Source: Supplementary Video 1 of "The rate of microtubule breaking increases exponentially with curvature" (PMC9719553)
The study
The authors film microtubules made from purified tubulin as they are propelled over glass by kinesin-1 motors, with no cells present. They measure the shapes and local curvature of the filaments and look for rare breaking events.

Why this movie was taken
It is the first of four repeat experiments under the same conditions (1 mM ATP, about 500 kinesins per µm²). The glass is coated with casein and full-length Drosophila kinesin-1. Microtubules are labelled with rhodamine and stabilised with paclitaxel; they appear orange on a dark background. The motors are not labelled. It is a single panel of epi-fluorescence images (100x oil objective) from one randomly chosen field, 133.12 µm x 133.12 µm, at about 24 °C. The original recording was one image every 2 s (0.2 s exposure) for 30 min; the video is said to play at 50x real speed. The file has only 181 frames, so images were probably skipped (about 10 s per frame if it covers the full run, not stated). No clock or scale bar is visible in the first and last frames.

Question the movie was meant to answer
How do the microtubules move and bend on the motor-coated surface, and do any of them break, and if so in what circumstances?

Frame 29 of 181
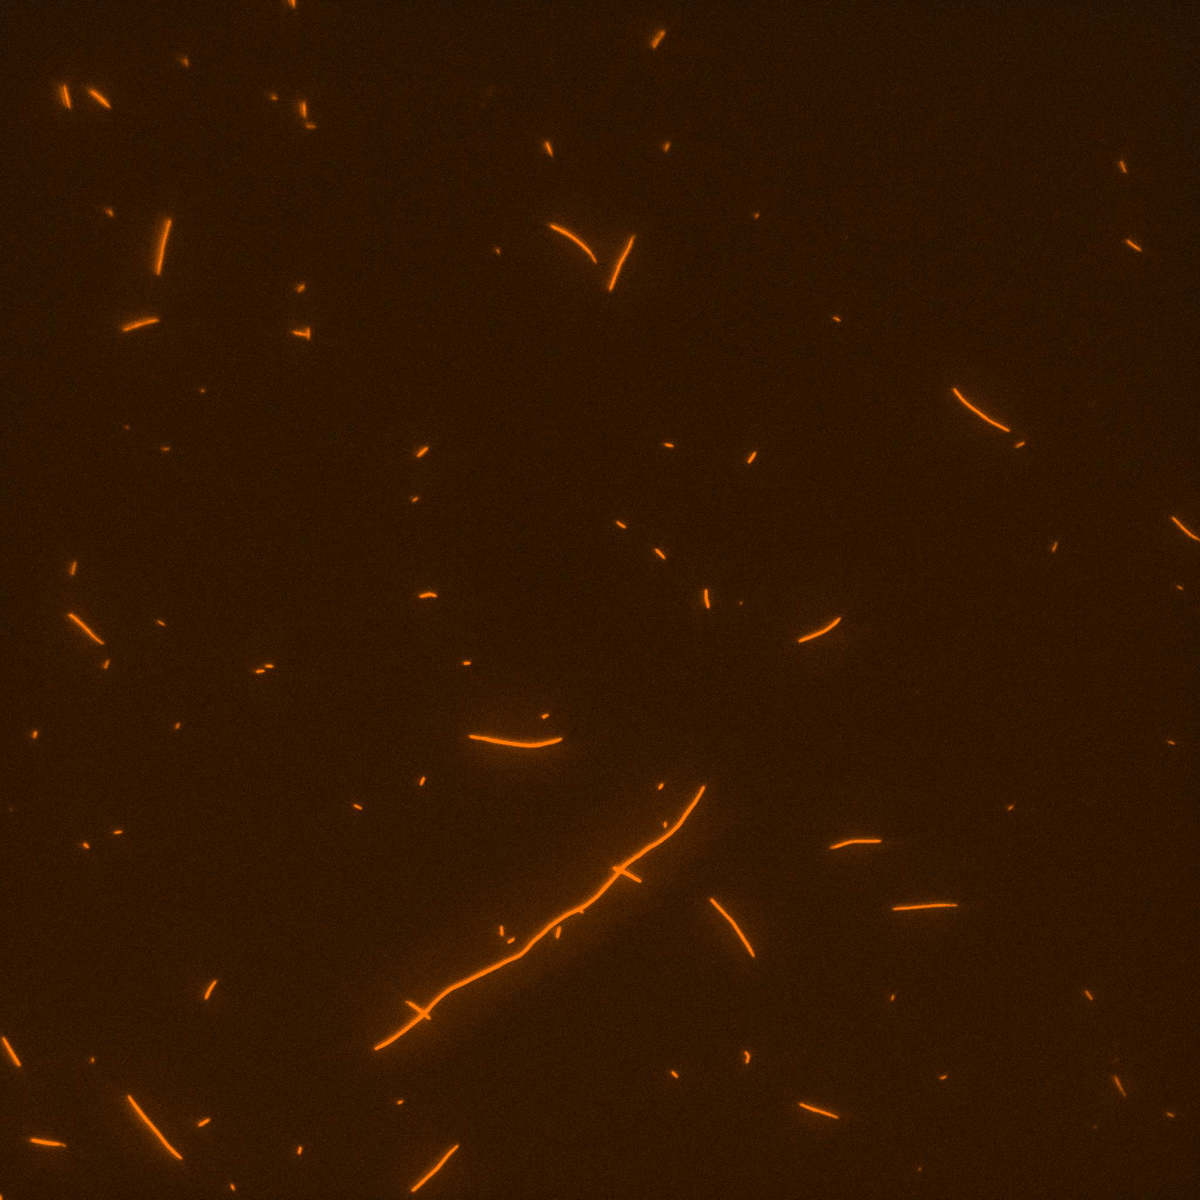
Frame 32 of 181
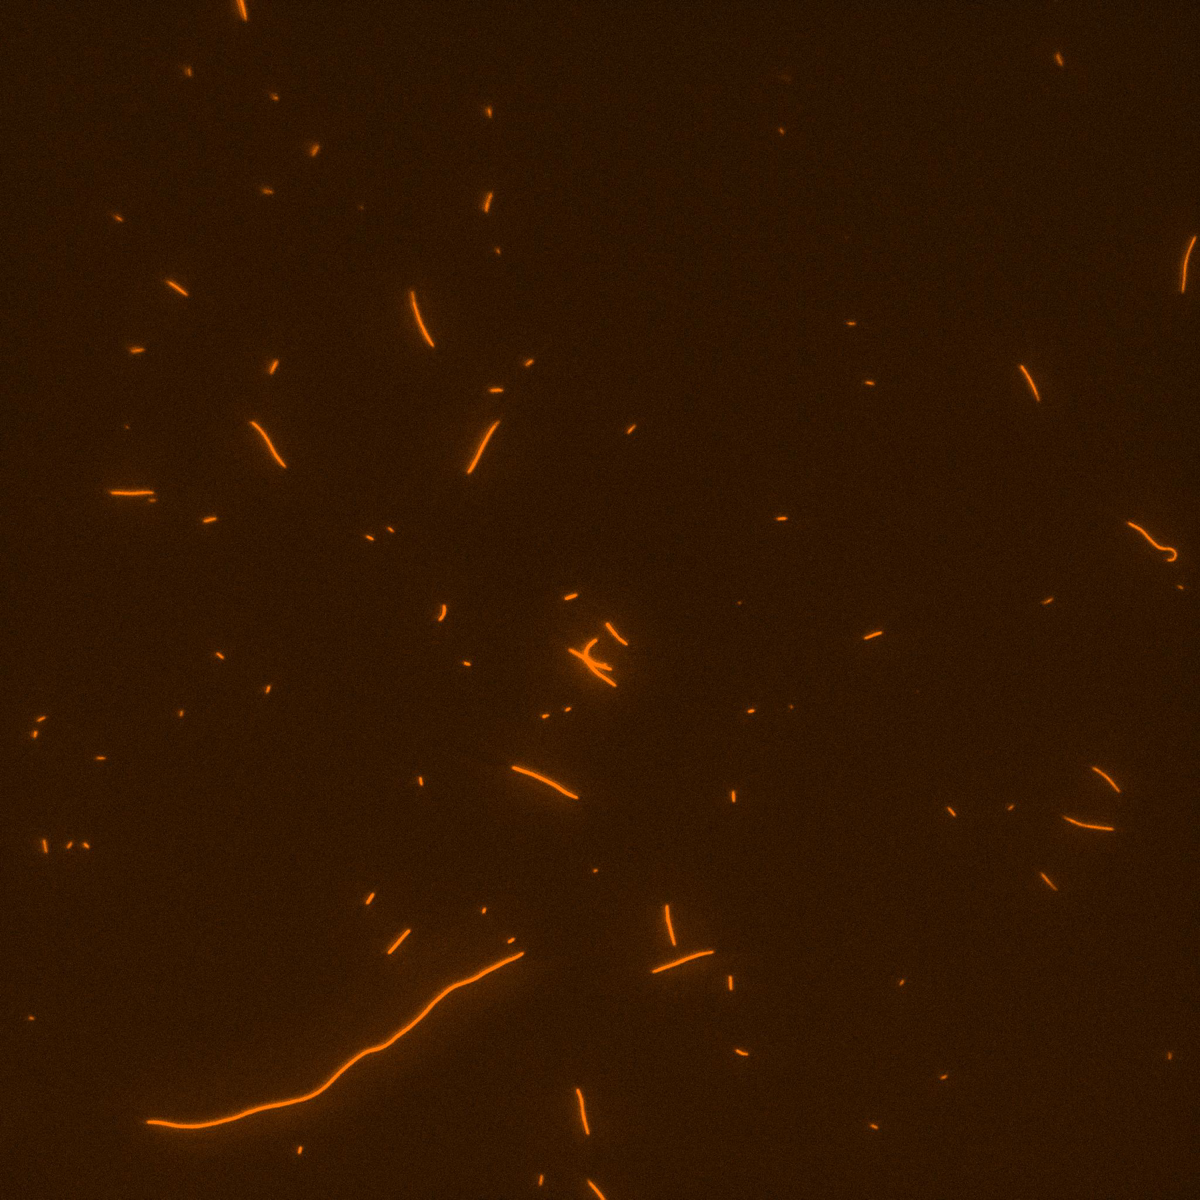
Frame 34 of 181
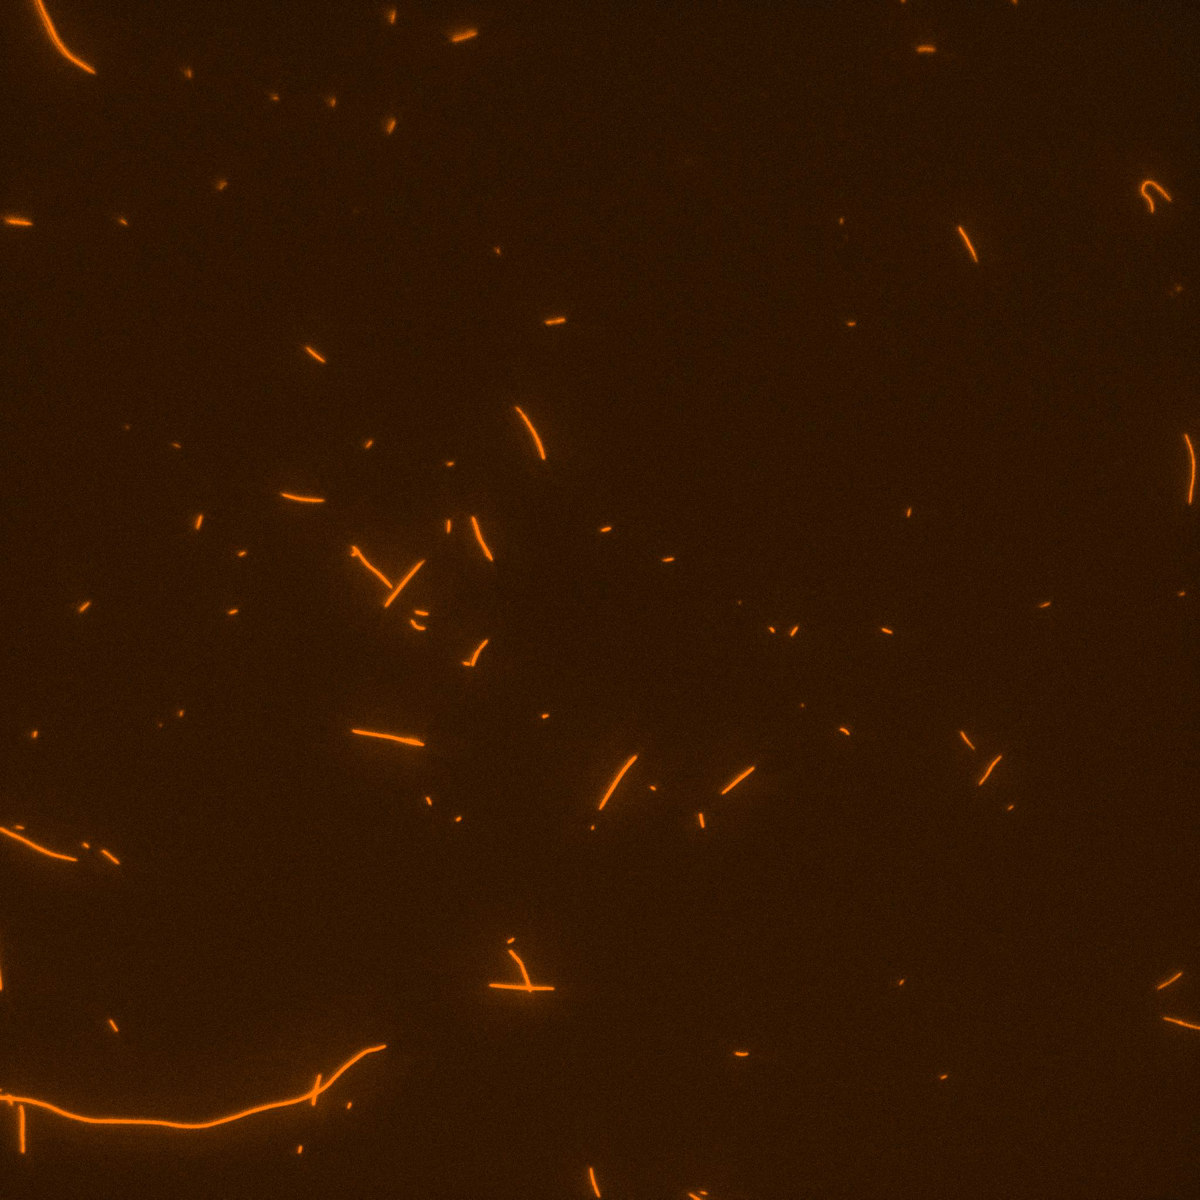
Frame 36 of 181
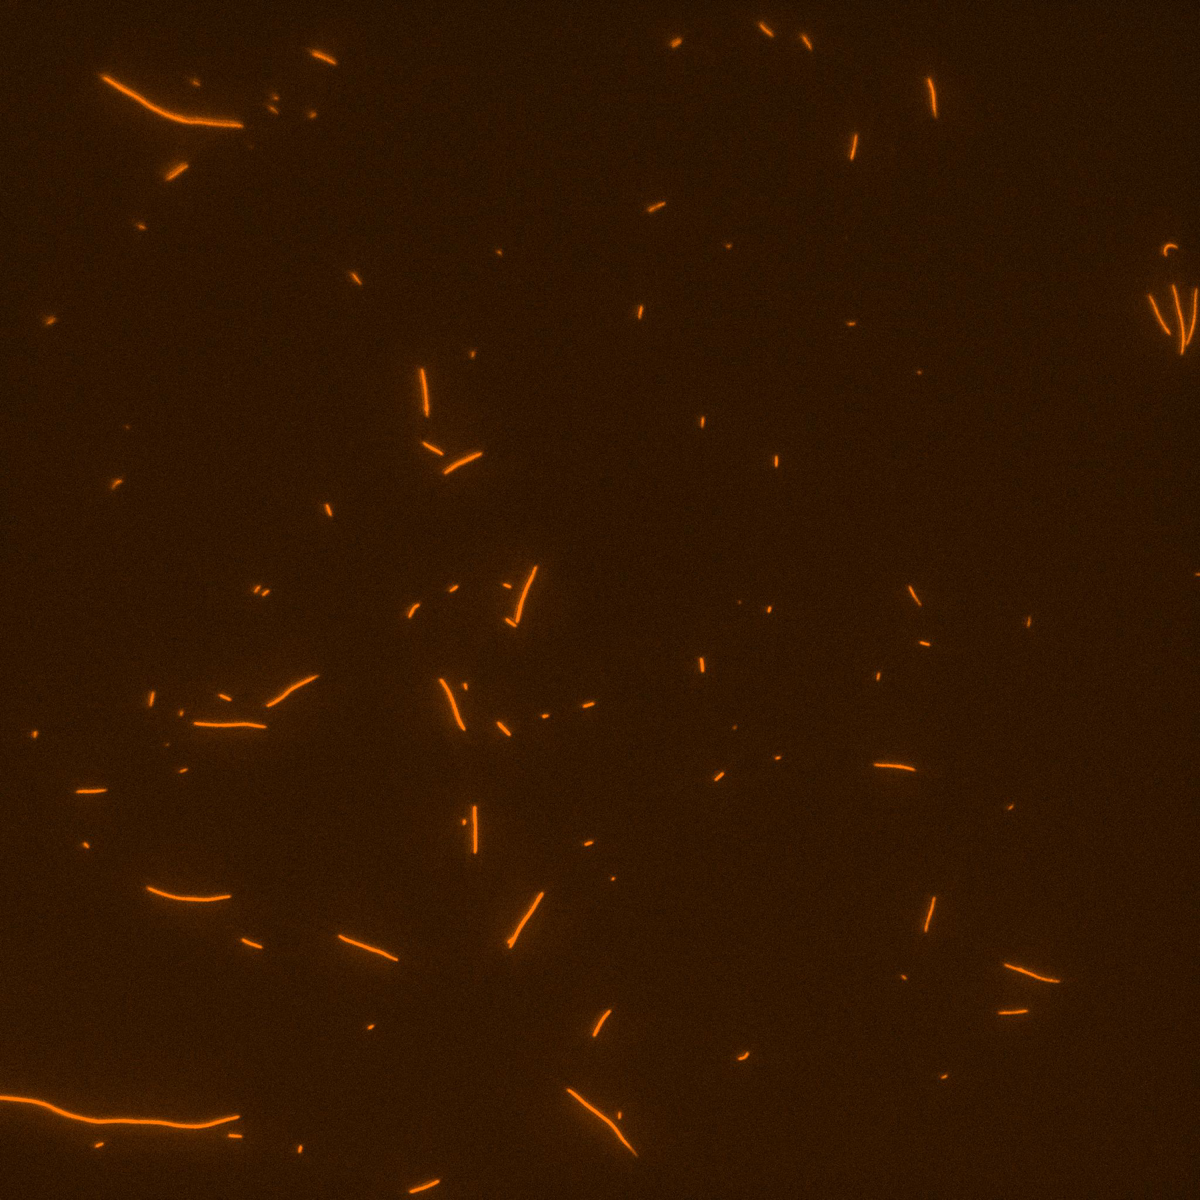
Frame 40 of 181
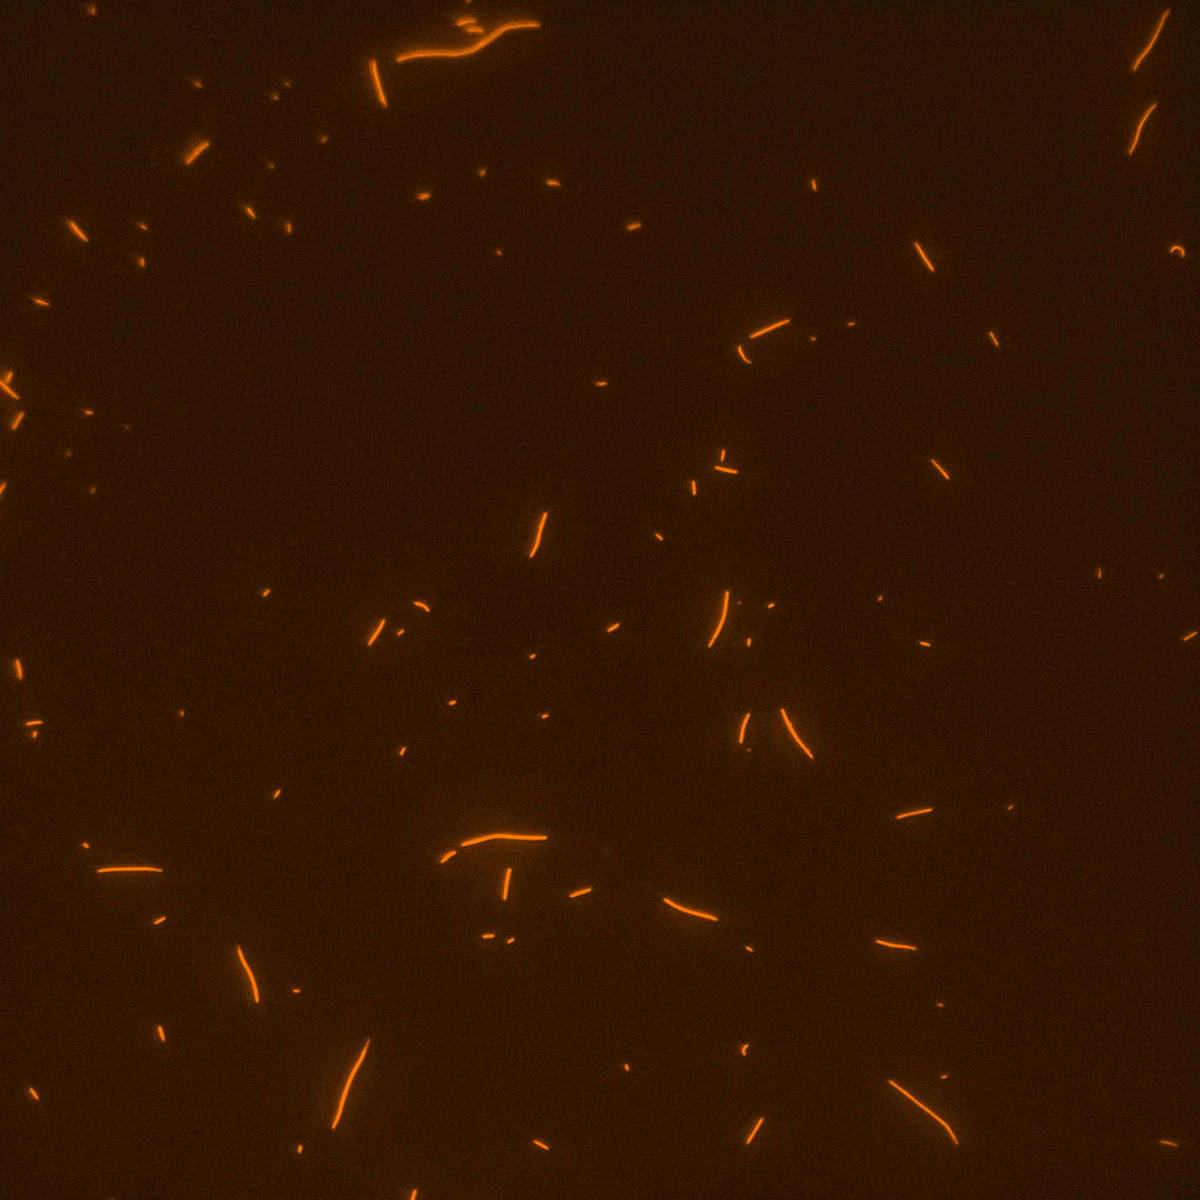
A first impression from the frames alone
A hairpin filament apparently breaks without a partner, leaving its hooked front behind. Seen: a 7 µm filament with a hook less than 1 µm in radius is replaced one frame later by a hooked 2 µm piece near the same site and a straight 5 µm piece farther on. The two approaching parallel filaments were still about 4 µm away. Inference: a caught front and pushing motors may be enough to fracture the lattice, with no filament contact.

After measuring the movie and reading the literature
A snagged microtubule breaks alone behind its hook
In one event, a microtubule pushed over glass by motor proteins bent into a tight hook and snapped with no visible filament touching it in the sampled images, leaving a stuck front piece pivoting for about 90 seconds; the source paper already describes this kind of breakage.

The missing tests come first. The 2 s images and labelled motors are not available, so I cannot see the moment of breaking, an arrested tip before it, or what the obstacle was. Everything below rests on 1 event.

What is seen is clear. A filament 6.79 µm long, hooked in frame 35, is replaced in frame 36 by a 2.01 µm hook and a 4.76 µm straight piece; lengths match and fluorescence matches within about 5%. Nothing was at the site earlier. The straight piece's tail had moved about 8.4 µm, a normal frame of gliding. The nearest other filament was 10.2 µm away before and 3.0 µm away after the break, so contact is very unlikely, though excluded by inference.

The front was held after the break. Over frames 38-45 one end varies by about 0.1-0.2 µm (SD) while the other varies by about 0.5 µm and ranges about 1.4 µm; the near end did shift about 0.5 µm between frames 36 and 38. By frame 46 the piece was free and straight, and it glided by 47. Its brightness argues against the half-bright protofilament bundles of PMC5175155. Being caught before the break, and by an inactive motor, is untested.

Several measurements do not help the pinning reading. The break lies 2.0 µm from the tip, in roughly the outer tenth of the paper's pinned breaks. The frame 34 hairpin had similar curvature and survived. The paper's combined fit gives both shapes about a 0.6 chance of breaking in 10 s, so it does not single out this break. The same fit gives the held residue a 0.001-0.003 chance of lasting as long as it did (0.09-0.12 at its lower limits), and it also overpredicts breaking of a neighbouring spiral. I therefore no longer use the fit as support.

The kind of event is the source paper's own main result: 111 of 116 breaks were in pinned filaments, with hooked shapes and pinned breaks in figures, and the obstacle is blamed on defective motors or dust. I opened all six main figures and Supplementary Figs 1, 2 and 4. The event list was not available.

A search that recovers this event found 0 clean repeats among 9 other candidates and in 0 of 3 other movies; it looks only for C-shaped residues and is weak evidence.

What is left is one severed front that survived about 90 s of tight bending and left intact, which I did not find described. It is one piece, below the authors' 3 µm limit, and noticed afterwards.

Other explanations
1. Contact with a passing filament, about 3%. For: two filaments approach; 10 s gaps. Against: 10.2 µm away in frame 35, 3.0 µm in 36 after the break; they would have to reach the hook and retreat. An unlabelled or very dim object cannot be excluded.
2. Two separate filaments or a newly landed 2 µm piece, about 2%. Against: nothing at the site in frames 31-35, no 7 µm parent afterwards, lengths add up.
3. Protofilament bundle splitting off, under 1%. PMC5175155 reports half-bright, short-lived pieces, often forming rings. Against: about 9.0k against 8.4k signal per µm, stable to frame 47, straight on release.
4. Break while gliding freely, with the front caught only afterwards, about 4%. For: no arrested tip is seen before the break, and the break is far from the tip. The paper has 5 gliding breaks in 116. Against: residue held from the first frame after the break. Photodamage may contribute to any of these and was not tested.

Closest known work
PMC9719553 (opened; nearest): same movie, phenomenon and mechanism. Left over: the fate of one severed front.
PMC13159159 (opened passages): kinesin-driven buckling breaks microtubules at high local curvature; motors plus streptavidin anchoring, no accidental tip catch.
PMC5175155 (opened passages): breakage in two is called common and attributed to photodamage or inactive motors; its new result is lengthwise splitting.
PMC12056559 (opened passages): simulated pinned filaments rotate or beat; passages read are not about breaking.
PMC4790857 (title and abstract only): transient pinning bends microtubules in cells.

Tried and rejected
Survey 1: no output. Survey 2 (27): mostly stationary short seeds crossed by passing filaments. Survey 3, intensity conservation (30), missed the known event because three filaments merge in frame 36. Survey 4 (33) missed it because the residue merges with a passing filament in frame 37. Survey 5 (35) recovers it; 9 other candidates rejected as whole filaments curling, touching stuck seeds, or bent gliders. Movie 2 frames 157-158 rejected: two filaments already overlap (37, 38). Movie 3 whole frames viewed, no clean case (36). Using the paper's fit as support for the break: dropped, because it predicts the same for the frame 34 shape that survived and wrongly predicts loss of the residue (40).

